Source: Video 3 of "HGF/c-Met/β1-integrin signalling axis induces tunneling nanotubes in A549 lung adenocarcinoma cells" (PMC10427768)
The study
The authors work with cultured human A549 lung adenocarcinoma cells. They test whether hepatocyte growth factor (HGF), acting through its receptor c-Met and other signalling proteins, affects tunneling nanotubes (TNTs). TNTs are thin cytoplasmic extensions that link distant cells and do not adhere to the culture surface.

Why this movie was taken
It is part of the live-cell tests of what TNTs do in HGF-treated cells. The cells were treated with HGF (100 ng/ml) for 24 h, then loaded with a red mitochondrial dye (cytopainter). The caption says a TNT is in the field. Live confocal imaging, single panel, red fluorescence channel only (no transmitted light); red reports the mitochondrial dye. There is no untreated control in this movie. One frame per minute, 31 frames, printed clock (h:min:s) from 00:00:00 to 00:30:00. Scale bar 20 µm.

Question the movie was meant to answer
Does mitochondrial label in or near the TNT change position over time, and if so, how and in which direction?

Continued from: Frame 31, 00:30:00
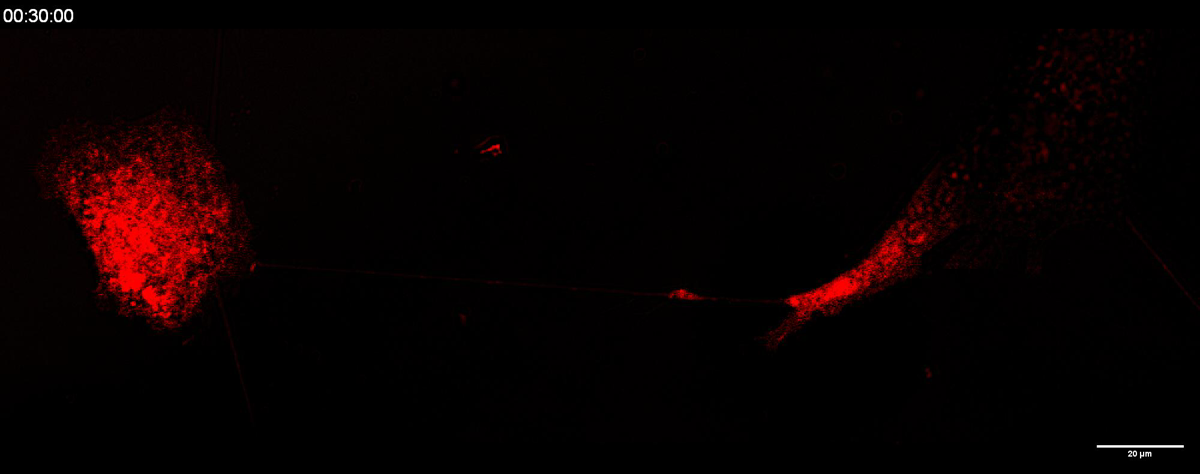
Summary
Two dye-loaded A549 territories remain joined by a thin, nearly straight strand about 110 µm long, traced continuously from 2 min. It shifts sideways with its base, as a taut TNT would. In the paper's transmitted-light version of this same field it swings across fixed specks without bending or moving them, which fits suspension. The large bulge on it, however, trails fine fibres whose outer ends stay put as it moves away, so the strand is, or was, tethered to the substrate there.

Label diverges from the middle of the strand. From 2 to 30 min the bulge moves about 12 µm toward the large cell. Two small beads behind it move about 12 and 19 µm the same way, the faster closing on the bulge, and spots nearer the bulge join it by about 14 min. The bead near the lone cell moves about 11 µm the opposite way, reaching that cell's margin by 29-30 min; a smaller one ahead of it got there at about 14 min and was lost against the cell. The central bead stays still until about 17 min, then shifts about 3 µm toward the large cell and resolves into two spots.

The fastest bead averages about 0.7 µm/min (0.012 µm/s), slower than mitochondria in neuronal TNTs, about 0.05 µm/s [PMC6341166], and than actin retrograde flow in HeLa protrusions, about 2.5 µm/min [PMC2518865]. The large cell's extension retracts about 12 µm, nearly all by 21 min, and forks, probably through contraction against two attachments. Dimming and recovery inside the cells mostly fit focus changes, but the best-focused frames also grow steadily dimmer, so bleaching or dye loss is probable.

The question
Yes, label changes position: slowly, in both directions, each body toward its nearer cell, while fixed debris stays put. Movement independent of the retracting extension has two supports. A bead that trails the bulge outruns both bulge and tip, and from 21 to 30 min the bulge advances about 4 µm and its trailing beads about 4-6 µm although the tip moves less than 1 µm. Uniform stretching is excluded for this half of the strand; slow organelle transport and membrane or cortical flow are not distinguished.

The movie does not show passage from one cell to the other. The bulge stays on the strand, and the larger bead is still distinct at the lone cell's edge at 30 min. The origin of each body, open continuity, the mechanism and any effect of HGF remain undetermined; there is no untreated control.

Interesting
1. Label diverges from about halfway along the strand. Neuronal TNTs can be bundles of thinner tubes with tips facing opposite ways, and transport was inferred to be one-way in each [PMC6341166]; two antiparallel tubes, or two protrusions meeting, would explain this. Confidence is low to moderate. Label the two cells' membranes differently, photobleach marks on the strand, and look for a junction by electron microscopy.

2. The bulge collects beads from behind and leaves fibres on the substrate as it moves. It may be a travelling membrane swelling packed with mitochondria, or a remnant of cell edge left in a bridge as the cells drew apart and now being reeled in. Confidence is moderate for a mobile, tethered swelling, low for its contents and origin. Combine membrane, mitochondrial-matrix and lysosomal markers in fast volume imaging, image adhesion proteins beneath it, and perturb microtubules or actin separately.

3. The extension forks, with a concave margin between the strand's base and a lower prong, yet label keeps moving after the tip stops. Retraction and label movement may have separate drivers. Confidence is moderate. Image paxillin and myosin II, cut the strand or prong by laser and measure recoil, and inhibit myosin II to see whether the tip stops while the beads continue.

